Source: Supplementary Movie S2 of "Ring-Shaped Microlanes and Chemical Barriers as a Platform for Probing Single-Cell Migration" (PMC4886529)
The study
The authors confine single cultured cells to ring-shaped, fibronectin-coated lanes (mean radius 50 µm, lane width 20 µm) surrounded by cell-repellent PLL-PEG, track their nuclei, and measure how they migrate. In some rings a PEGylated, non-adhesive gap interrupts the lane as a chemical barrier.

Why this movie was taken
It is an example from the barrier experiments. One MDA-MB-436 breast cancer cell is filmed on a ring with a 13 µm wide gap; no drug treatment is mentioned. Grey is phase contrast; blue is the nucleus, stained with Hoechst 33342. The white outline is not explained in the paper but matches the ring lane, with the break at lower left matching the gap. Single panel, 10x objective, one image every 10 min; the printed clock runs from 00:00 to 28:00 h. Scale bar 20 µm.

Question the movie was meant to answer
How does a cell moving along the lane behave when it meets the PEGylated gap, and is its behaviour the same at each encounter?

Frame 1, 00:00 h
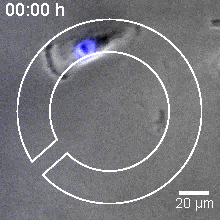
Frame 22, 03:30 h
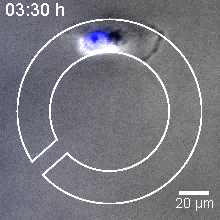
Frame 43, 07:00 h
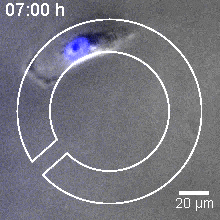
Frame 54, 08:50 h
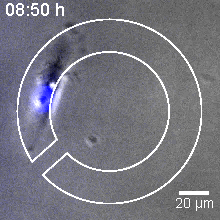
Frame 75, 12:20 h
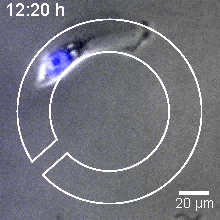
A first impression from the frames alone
The organelle-rich side of the nucleus never switches, even when the cell reverses. Seen: in the sampled frames the phase-dark granular zone lies on the clockwise side of the nucleus at 00:00, 02:20, 03:30, 05:30, 07:00, 08:40, 12:20 and through the late run. It therefore trails during counterclockwise runs and leads during clockwise runs. It turns with the cell around the ring, so it is not fixed shading of the field. Inference: reversal swaps the lamella but leaves a fixed internal axis (possibly centrosome, Golgi or perinuclear vesicles). Both counterclockwise runs, with the zone behind, ended in reversal. The only very long run had the zone in front, although the first clockwise run also reversed. A slow internal axis could bias which direction persists, including whether the cell retries at the gap. With four runs in one cell this is only a hypothesis.

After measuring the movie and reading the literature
Vesicles keep their side when the cell reverses
In two crawling cancer cells, bright vesicles beside the nucleus stayed on the same side in all three reversals where they could be followed, but the dark zone first noticed is mostly a lighting effect and nothing shows that the vesicles' side decides how long a cell keeps going.

The needed tests that cannot be run come first: a Golgi or centrosome label, many cells, and runs on these rings not cut short by a gap. So neither cause nor any effect on persistence is tested here.

A cell on a ring can turn back by building a lamella at its other end. The reader proposed that a dark granular zone stays clockwise of the nucleus through reversals. The dark zone is mostly optics: which side looks darker follows ring position, with R2 0.88 here and 0.80 in S3 and nearly the same phase, and relief points down the image in four movies. In S2 the dark side flips on the right and bottom of the ring.

What survives is narrower. From about frame 29 a bright vesicle lies 8-15 um clockwise of the nucleus. Viewing every frame from 24 to 71, I did not see it cross the nucleus through a reversal near frame 31, a counterclockwise run, and the rest at the gap near frame 60; it is faint at 37-41 and 59-65. Vesicles stay clockwise in the long run that follows. In S3 a vesicle stays about 15 um clockwise through the single reversal it covers, near frame 121. That makes 3 of 3 reversals in 2 cells.

Fine texture, compared just before and after each reversal at matched ring positions, keeps its side in 3 of 3 reversals in S2. It does so in only 3 of 5 in S3, 0 of 1 in S5 and 1 of 3 in S1, often near zero. At S2's first reversal the blob measure does not agree with texture. The title's 'never' is therefore too strong, even though nothing contradicts the vesicles themselves.

The simplest reading, inferred and not shown, is that reversal swaps protrusions and leaves the cell body's layout alone. Passive vesicles that happened not to cross remain possible. The idea that the side biases persistence is unsupported: in S2 direction and vesicle side are confounded, one clockwise run ended early, and S3 ran 223 um with the vesicle behind at the end and 204 um with it in front, at similar speeds. Both arcs are limited by the gap, so this is weak evidence either way.

The source paper, including Figures 1-4 and Figure S2, does not address organelle side. Glioma work on lines already found that centrosome side has no major effect on direction, with the centrosome usually trailing. What is left is a small new case, in two cells.

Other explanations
(1) Everything is relief shading: about 0.95 for the dark zone (R2 0.88 and 0.80); about 0.05 for vesicles, which are compact, keep their side around the ring, and are seen frame by frame. (2) Slowly drifting passive vesicles that happened not to cross the nucleus in a few hours: about 0.2. FOR: texture side is unstable in S3, S1 and S5; only three events. AGAINST: nearly constant distance in S2 and S3 over hours. (3) An internal axis that biases persistence or retry at the gap (the reader's idea): about 0.05. FOR: the long S2 run (661 um, 40 um/h) had vesicles in front, the counterclockwise runs were short (-22, -87 um); both S2 crossings of the gap were made with vesicles in front and the failed approach with vesicles behind. AGAINST: the first clockwise S2 run also ended after 55 um, the -87 um run ended at the gap, and S3 ran -223 um at 58 um/h into the gap (vesicle behind from about frame 104) and 204 um at 65 um/h with it in front. The S3 comparison is weak because the gap ends the runs. Direction and vesicle side are confounded in S2.

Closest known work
Nearest, opened: PMC3972233, C6 and U87 glioma cells on fibronectin lines with tracked centrosome. Same: reversals in 1D, and the centrosome's side has no major effect on direction of nuclear movement. Differs: labelled; centrosome behind the nucleus 66% and 63% of the time, lagging at reversal by 15 and 7 min. PMC8963884 (opened): RPE1 nucleus-Golgi axis aligns with migration and reorients over hours; cites Pouthas 2008, not opened, for Golgi behind the nucleus on 1D lines. PMC11062138 (opened): review of 1D migration; reversals explained by protrusion competition and clutch noise. PMC10942803 (abstract only): organelle side and chirality on rings. What is left as new: only that unlabelled vesicles kept their side through three reversals in two MDA-MB-436 cells on rings.

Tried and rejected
Grey-level dark side as organelle marker: rejected as relief shading. Percentile and brightest-spot measures: partly caught the halo at S2 frames 58-66 and were replaced by an isotropic blob measure. Texture as a general marker of a fixed side: rejected, 7 of 12 reversals. Organelle side setting persistence: not supported. S1, S4, S5 as replicates: no clear vesicle. Further searches gave nothing closer in titles and openings.

